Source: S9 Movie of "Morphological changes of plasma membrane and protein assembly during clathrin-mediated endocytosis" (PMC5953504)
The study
The authors combine a tip-scanning high-speed atomic force microscope (AFM), which maps the shape of the cell surface, with a confocal laser scanning microscope, to follow membrane shape and protein location together during clathrin-mediated endocytosis in living cells.

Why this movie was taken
It adds an actin marker to the combined imaging. Live COS-7 cells (monkey kidney, fibroblast-like) express mCherry-clathrin light chain a (red, marks clathrin) and EGFP-Lifeact (green, marks actin filaments). No inhibitor or knockdown is mentioned for this movie. Four panels: mCherry-clathrin top left, EGFP-Lifeact top right, overlay of the two fluorescence channels bottom left, AFM bottom right in grey (presumably brighter is higher; no height scale is shown). The field is 6.0 × 4.5 µm. Images were taken every 10 s at 28 °C; no clock is printed. AFM and confocal were aligned in position but scanned by independent controllers, so they are not perfectly synchronised.

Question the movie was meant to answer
How does the actin signal around clathrin-coated pits behave over time, and how does it relate to the shape of the membrane there?

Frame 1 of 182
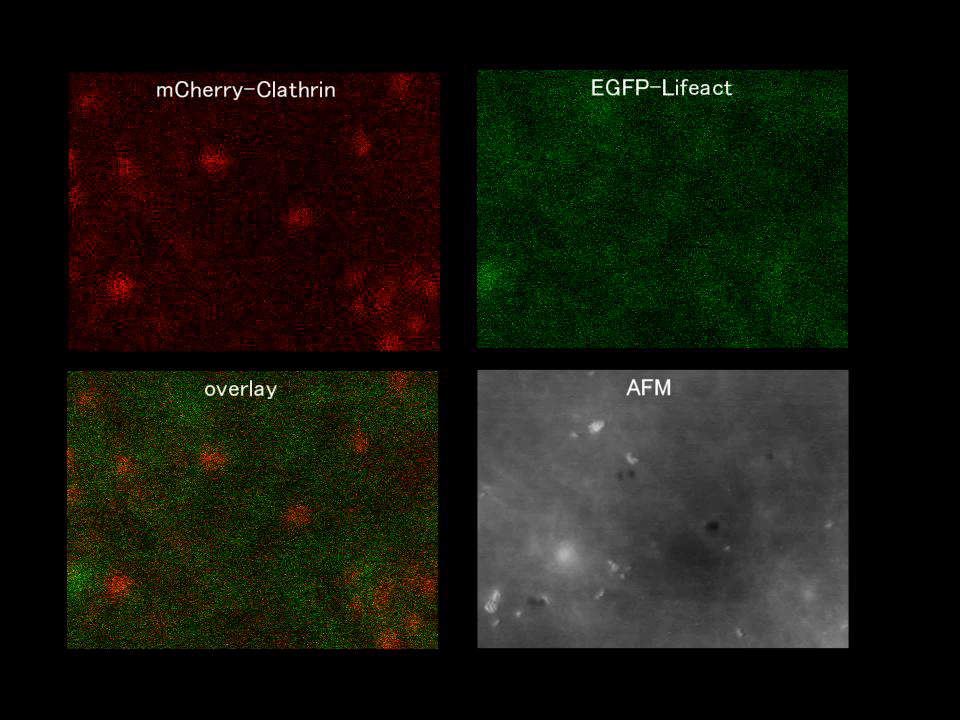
The scanned patch is the plasma membrane of a living COS-7 cell, with its clathrin coats and the cortical actin beneath. In clathrin-mediated endocytosis, adaptors recruit clathrin, the coat helps bend the membrane into a pit, and dynamin cuts the neck to free a vesicle. Work in other mammalian cells shows branched actin, nucleated by Arp2/3, often assembling late at the pit, where it can help with invagination, scission or closure. How much it is needed varies with cell type and membrane tension. Here Lifeact reports filamentous actin while the AFM tip reads the membrane opening from outside, so actin's arrival can be timed against a pit's closing.

Several sites are already invaginated. Four of the clearer clathrin spots each lie close to one or two dark depressions, with a small, similar offset that probably reflects imperfect registration. Other clathrin spots, including the cluster near the lower right corner, have no obvious opening; they could be flat coats, closed pits or internal clathrin carriers. Lifeact is diffuse, as expected of a cortical meshwork, and none of the open pits carries a distinct actin focus. The one brighter actin patch, at the left edge, lies beside a clathrin spot rather than on it.

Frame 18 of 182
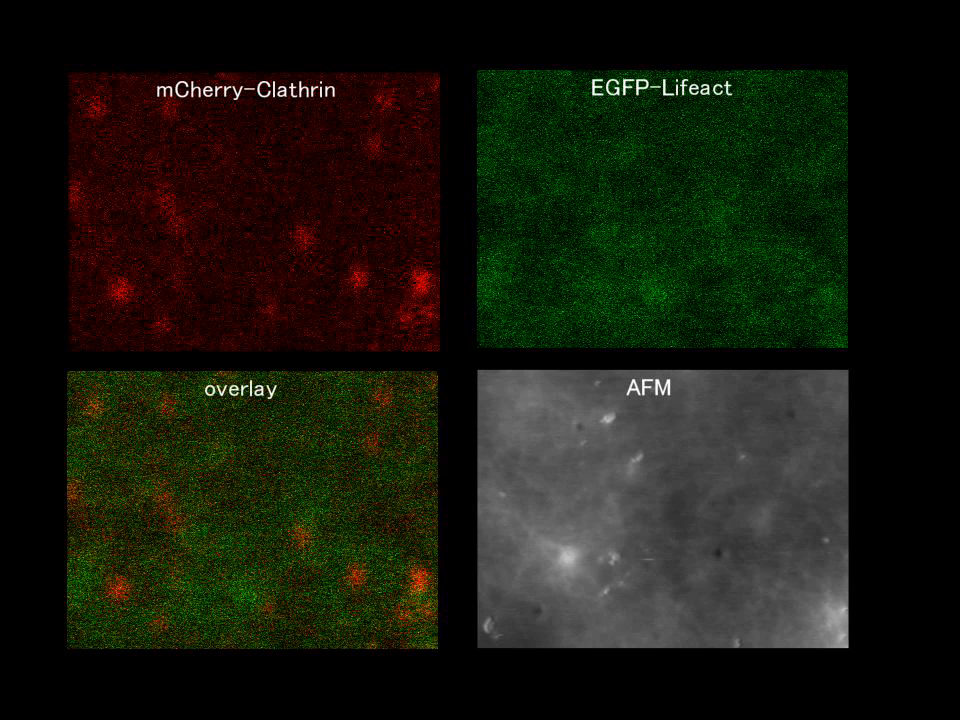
Over these 170 s the coats turn over quickly, and every pit open at the start completes its cycle. The lower-left pit closes within 10 s, the central one at about 50 s and the upper-right one at about 110 s, each giving way to a small membrane swelling before its clathrin fades. The paired pits at the upper-left coat close one after the other, at about 80 and 130 s. A short-lived pit also opens in the lower-right cluster at about 50 s and closes by 90 s, so at least some of that clathrin sits on the plasma membrane. Closure followed by clathrin loss fits internalisation and uncoating, though fission itself is not visible.

The second upper-left closure brings a distinct Lifeact focus. It appears with a large swelling at about 130 s, lasts 30–40 s and outlives the bright coat, so a local actin burst is probably pushing membrane over the pit. The central closure has a weaker Lifeact rise and the upper-right one none that stands out. At several pits the swelling first rises on one side of the opening, fitting lopsided closure.

Endocytosis also restarts nearby. A new pit opens at the old lower-left site, another about 0.3 µm from the former central pit, and two more near the upper edge. Such reuse suggests local hotspots.

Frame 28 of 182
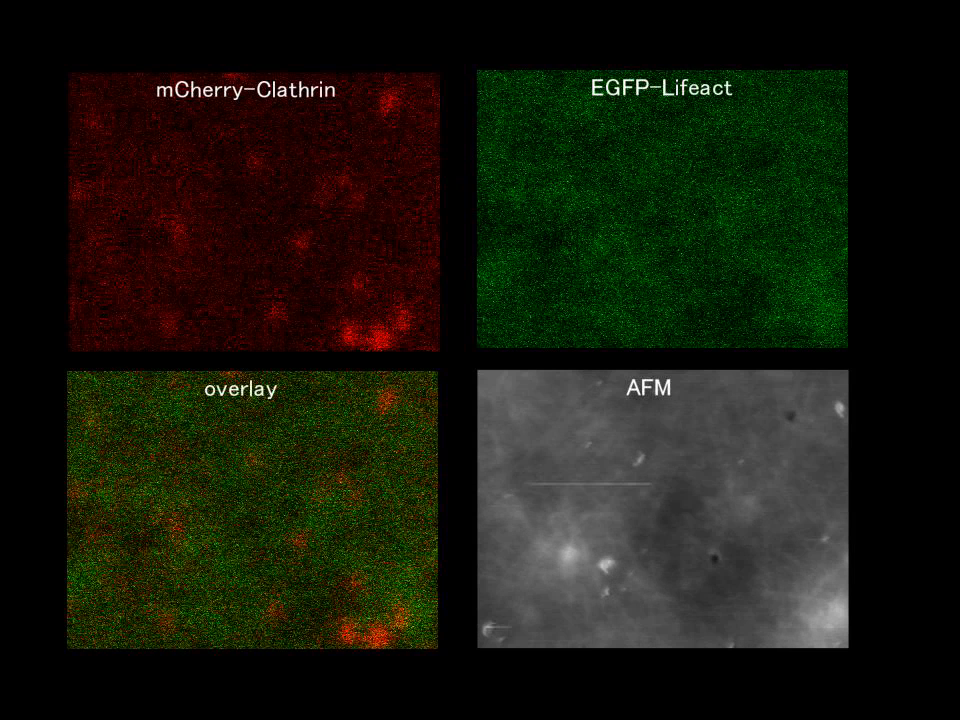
Two more open pits close and lose their coats during these 100 s. The small pit near the upper edge, left of centre, goes first: within about 20 s its opening gives way to a small bright swelling, which flattens as the clathrin fades. The lower-left pit stays coated longer. Its opening becomes more distinct while membrane rises on one side of it for about 30 s, then it disappears within about 10 s beneath a low swelling; clathrin is already dimming before closure and is almost gone by now, consistent with uptake and uncoating. The one-sided rise suggests membrane folding over the pit from one edge rather than a ring closing evenly.

Not all pits share this timing. The right-of-centre pit and the one near the upper right corner are still open and coated, so they may be maturing slowly. New coats gather near the lower right corner without visible openings, and could be flat lattices or internal carriers.

Lifeact stays diffuse, with no convincing focus at either closure. The swelling could be membrane lifted by actin, but a brief or small actin burst would be lost in the cortical signal.

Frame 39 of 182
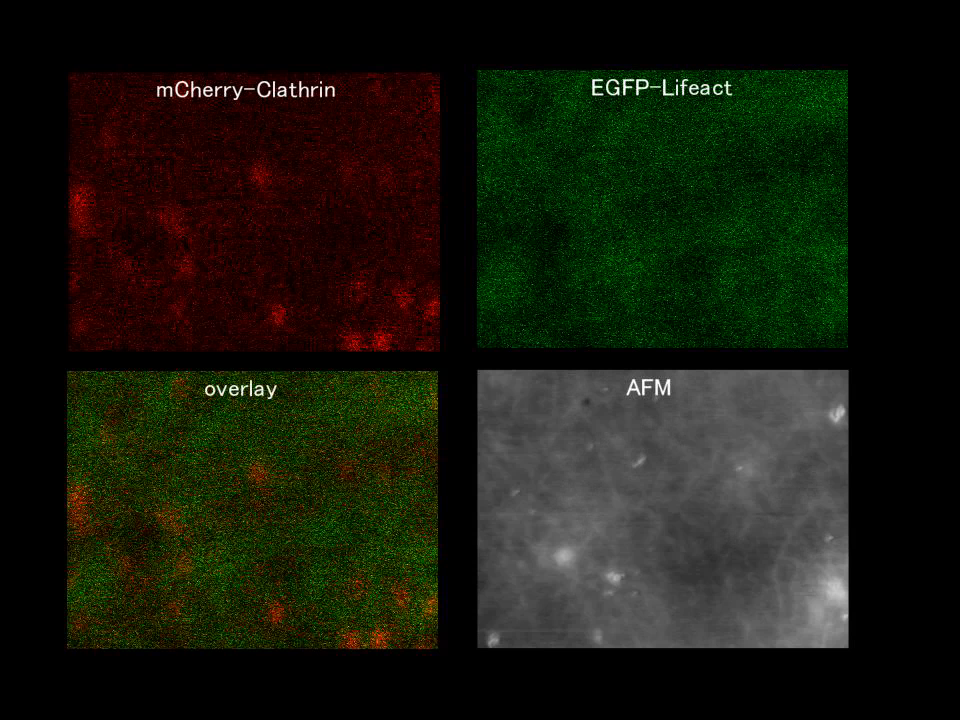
The two slow pits now finish, so they were delayed rather than stalled for good. The right-of-centre opening disappears within 10 s beneath a low, off-centre swelling, and its clathrin fades over the next 20–30 s. The pit near the upper right corner closes about 20 s later under a brighter swelling, and its coat is gone some 30 s after that. This order, closure first and clathrin loss second, fits scission followed by uncoating.

At the upper right, Lifeact rises around the coat in the two scans after the opening disappears, as expected if actin arrives at closure. The rise is broad, however, so the cortical meshwork may simply have thickened there. The right-of-centre pit has no clear Lifeact focus.

New assembly continues: a small opening appears near the upper edge with faint clathrin nearby, while the coat left of centre strengthens without a distinct opening, perhaps still shallow. The lower-right clathrin rearranges within tens of seconds, favouring mobile internal carriers over stable flat lattices for at least some of it.

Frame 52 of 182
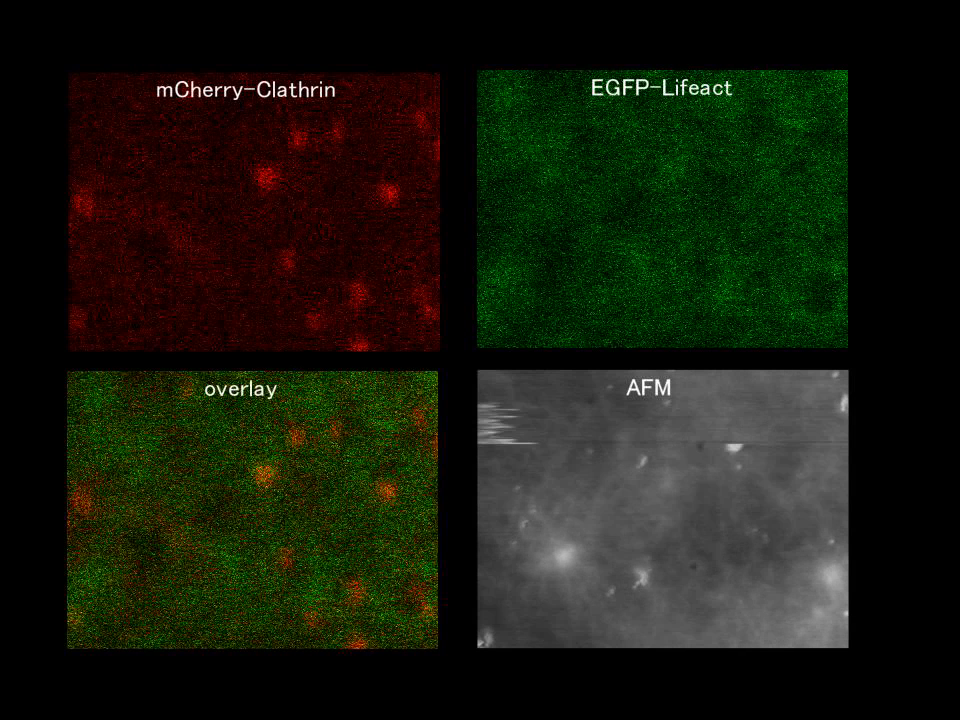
Two new sites invaginate here, and in both the coat comes before the pit. Below centre, faint clathrin gathers from the first 10–40 s, and the matching opening is visible by about 70 s. Nearer the upper edge, clathrin appears at about 80 s and its opening by about 100–120 s. This order fits coat assembly accompanying bending. By contrast, the strengthening central coat and a bright new one toward the right show no distinct opening; they may be shallow, or sit on internal carriers.

The small upper-edge pit behaves differently from the closures so far. Its opening shallows over 30–40 s and disappears without a swelling, weak clathrin persists, and an opening is back at the same place about 50 s later. It may have flattened and re-deepened instead of being taken up, or a new pit may have formed there.

Lifeact forms a strong local focus at the raised membrane below left of centre from about 30 to 110 s. That protrusion enlarges with it, then both decline, suggesting actin polymerisation lifting the membrane. Nearby clathrin fades meanwhile, but no opening can be followed closing there, so this is probably a cortical protrusion unrelated to endocytosis. Neither new opening has a distinct Lifeact focus.

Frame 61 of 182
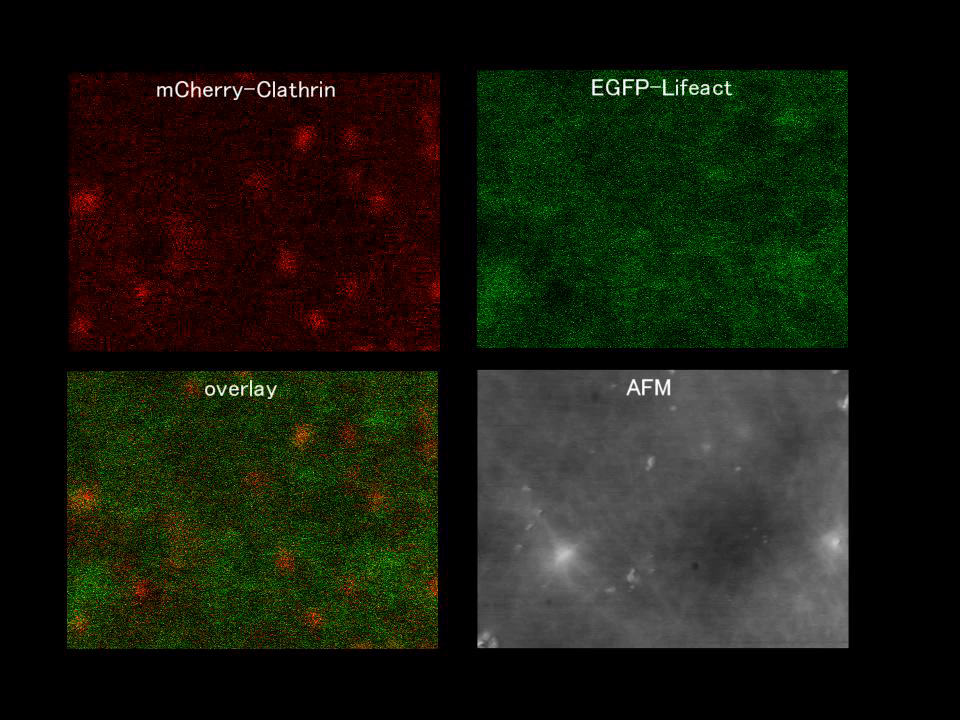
One pit appears to have just closed. Near the upper edge, the opening that followed its clathrin coat in the last interval stays visible for about 70 s, then gives way within the final 20 s to a small swelling. Its coat is still bright, so uncoating has not begun. Lifeact overlaps this coat more at that moment, as would be expected if actin lifts membrane over the pit, but there is still no discrete focus, and the clearer Lifeact patches lie away from it.

The below-centre pit stays open and coated, so the two pits mature at different rates. The opening that reappeared at the small upper-edge site becomes a steady pit, so that site is active again. At the lower left a new opening forms at the end, with clathrin gathering about 20 s beforehand, again coat first and opening second.

The bright central coat fades within about 30 s without a distinct opening. It may have been an already closed pit uncoating, an abortive coat, or a carrier leaving focus.

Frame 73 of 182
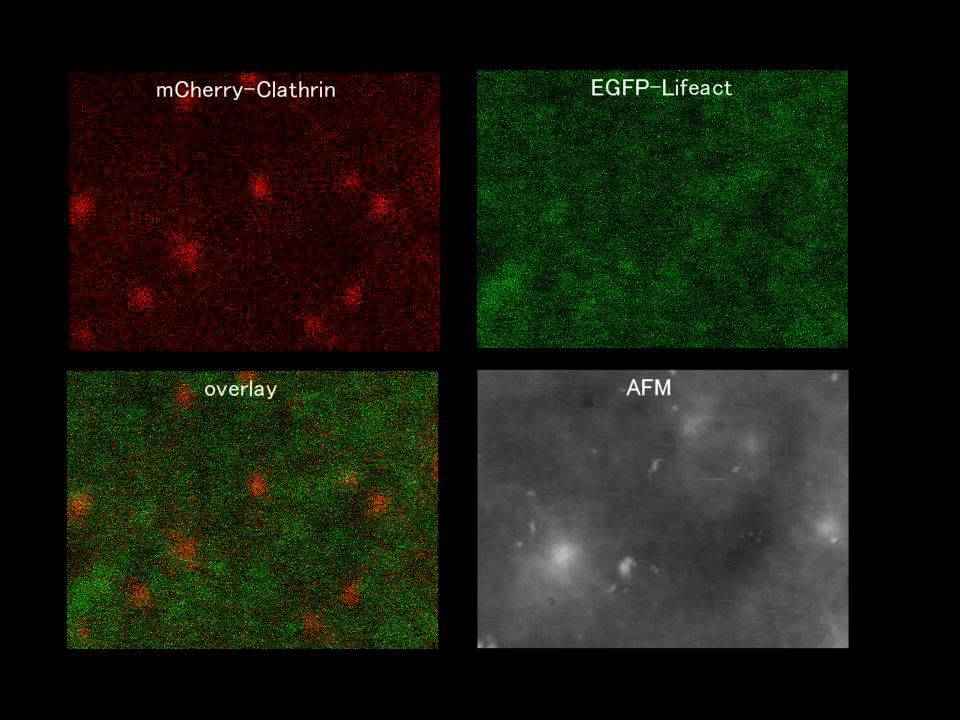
Two pits finish here, giving the clearest support yet for closure followed by uncoating. The upper-edge pit that had just closed loses its bright clathrin within the first 20 s. The below-centre pit remains open at first, then closes between about 20 and 40 s while its clathrin dims, leaving almost none by 60 s. Rapid scission and uncoating would explain this, but neither closure shows a discrete Lifeact focus.

The upper-edge and lower-left pits remain open and coated. The central site rebuilds a strong coat, and clathrin left of centre gathers from a diffuse patch into a compact spot; neither has a visible opening, so both may be shallow or internal.

Around the vacated upper-edge site, membrane rises broadly after about 60 s, once the coat has gone. With no matching Lifeact focus, this looks more like cortical remodelling than a pit-closing swelling. Late on, Lifeact overlaps a small coat to the right, but without a visible opening I cannot tie it to closure.

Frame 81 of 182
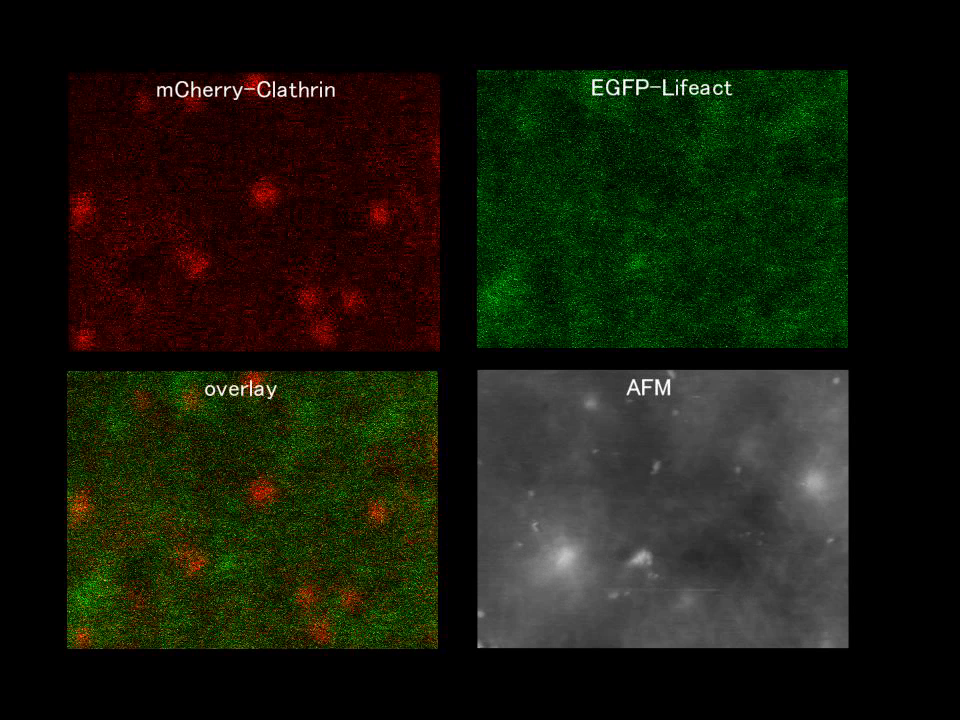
The upper-edge pit has just closed, and actin arrival and membrane swelling coincide well here. A small bump rises beside the opening over the last 20–30 s; the opening is still distinct 10 s before this frame, then a bright swelling replaces it. Clathrin is dimmer but still present, and Lifeact rises locally around the coat. This sequence fits actin polymerising at closure and lifting membrane over the pit from one side, although the Lifeact patch is broad and clear only in this last frame.

The lower-left pit finishes earlier: its opening is lost within about 10–20 s and its clathrin falls sharply just after, with no clear swelling or Lifeact focus.

A separate Lifeact focus strengthens over the final 20 s beside the raised membrane below left of centre, probably an actin-supported protrusion. The neighbouring clathrin stretches and shifts without an opening, favouring an internal carrier over a shallow pit. Meanwhile one lobe of the broad upper rise vanishes, and a low bulge appears at the centre and moves more than 1 µm to below centre within about 30 s. No actin focus follows it, so not every swelling marks endocytosis. Clathrin also accumulates at the lower right, again without openings.

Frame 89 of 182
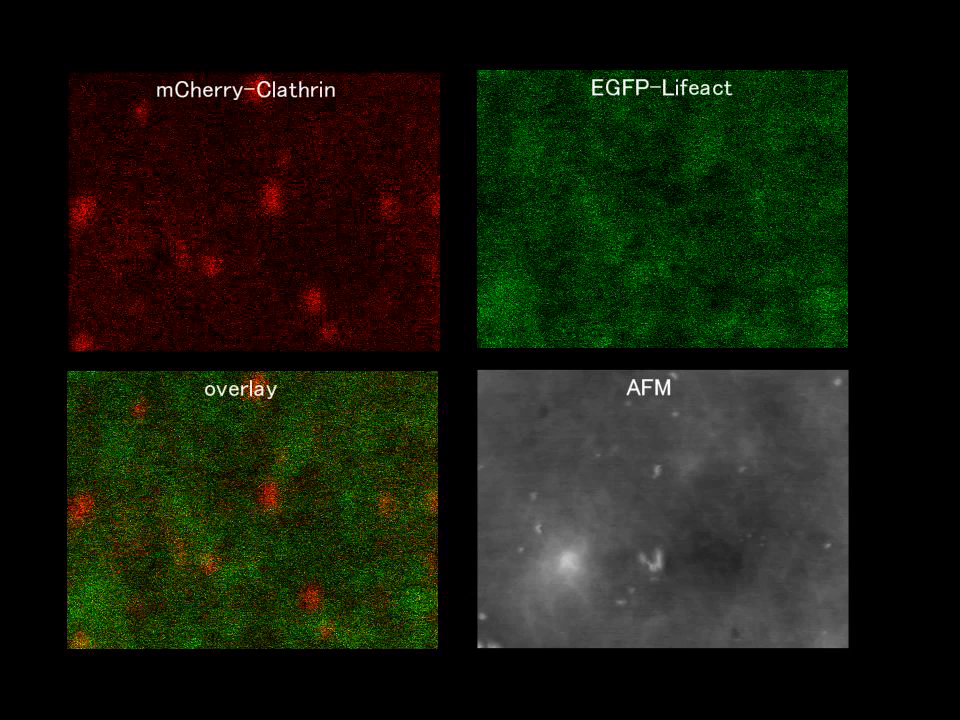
The upper-edge pit completes its cycle. Its swelling stays bright for about 20 s and is nearly flat by 50 s, while its clathrin is gone within about 20–30 s. Lifeact stays locally raised around the coat for the first 20 s and then subsides as the swelling falls. Actin, swelling and coat loss therefore overlap here, strengthening the case for an actin push at closure.

To its left, a weak coat strengthens and its shallow opening becomes distinct within about 20 s, again coat first. A small depression now also lies beside a lower-right coat, so part of that cluster sits on the plasma membrane, while a neighbouring spot vanishes without an opening.

Below centre, the Lifeact focus spreads into an arc over 30–50 s as a ridge lengthens and curls into a hook, then fades while the ridge remains. This is probably a small actin-built fold, unrelated to a coat. The large bulge near the right edge stays put for 20 s, then travels about 1.5 µm over 30–40 s and leaves past the upper edge without matching clathrin or Lifeact. Such movement suits an organelle pressing from beneath better than a collapsing cortical bump.

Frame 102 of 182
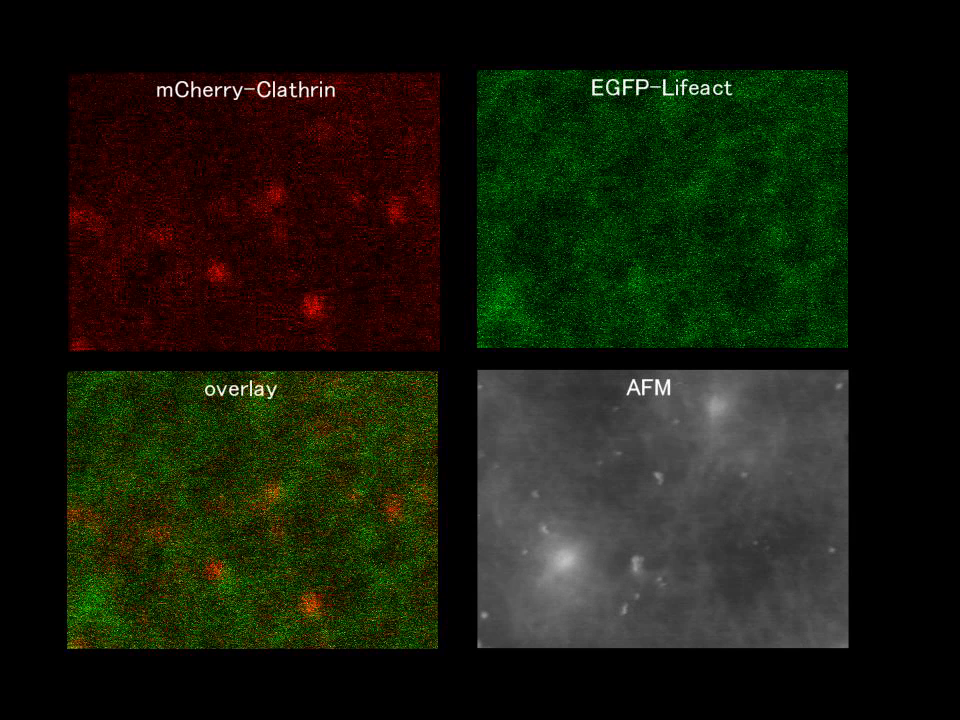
The pit at the upper left, which opened in the last interval, now closes. Its opening is still visible at 50 s, with a small bump beside it, a swelling replaces it at about 60 s, and its clathrin is gone by 90 s, again fitting closure followed by uncoating. No discrete Lifeact focus accompanies this. The lower-right pit finishes later: its coat stays bright until about 110 s, but by now both coat and opening are gone.

The large central coat never shows an opening, yet Lifeact brightens over it intermittently from about 50 s, most clearly at 80 and 110 s, while the membrane there is slightly raised. The coat breaks up from about 110 s. Actin may act on a flat or already closed coat here, though what it does cannot be read from this.

Actin also tracks membrane shape at the fold below centre. Lifeact returns there strongly within 20–30 s as the ridge thickens, then weakens, and rises again at about 110 s as the fold contracts to a compact protrusion. Repeated polymerisation and disassembly probably remodel it, independently of clathrin. A new bulge enters near the upper edge and moves inward without matching clathrin or Lifeact, perhaps an organelle passing beneath the cortex.

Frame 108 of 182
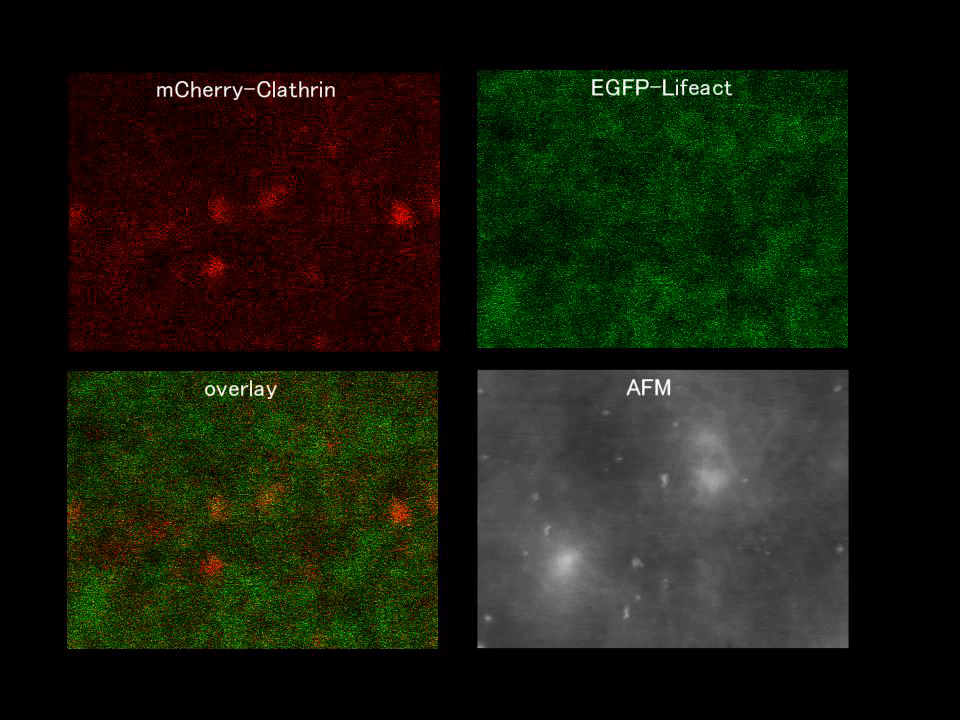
The actin-associated fold below centre is shrinking again. At the start it is a compact protrusion with a local Lifeact signal. That signal disperses into the cortex within about 10–20 s, and the protrusion is clearly smaller by the end. Actin loss with membrane retraction fits the earlier view of a polymerisation-supported fold.

Coats keep turning over, but I cannot follow a pit opening and closing here. The bright coat below right of centre vanishes within 20 s. A weaker spot appears about 0.5 µm away in the same step, then dims without disappearing; it could be a displaced remnant, as of a closed pit or carrier moving off, or a separate new coat. Another coat left of centre assembles over about 40 s, still without an opening. Clathrin toward the right brightens, shifts and vanishes within tens of seconds, favouring a mobile carrier.

The upper bulge travels about 1 µm inward and becomes two-lobed, while the left bulge stays put. Neither has a convincing Lifeact focus, so a moving organelle beneath the cortex remains plausible for the upper one.

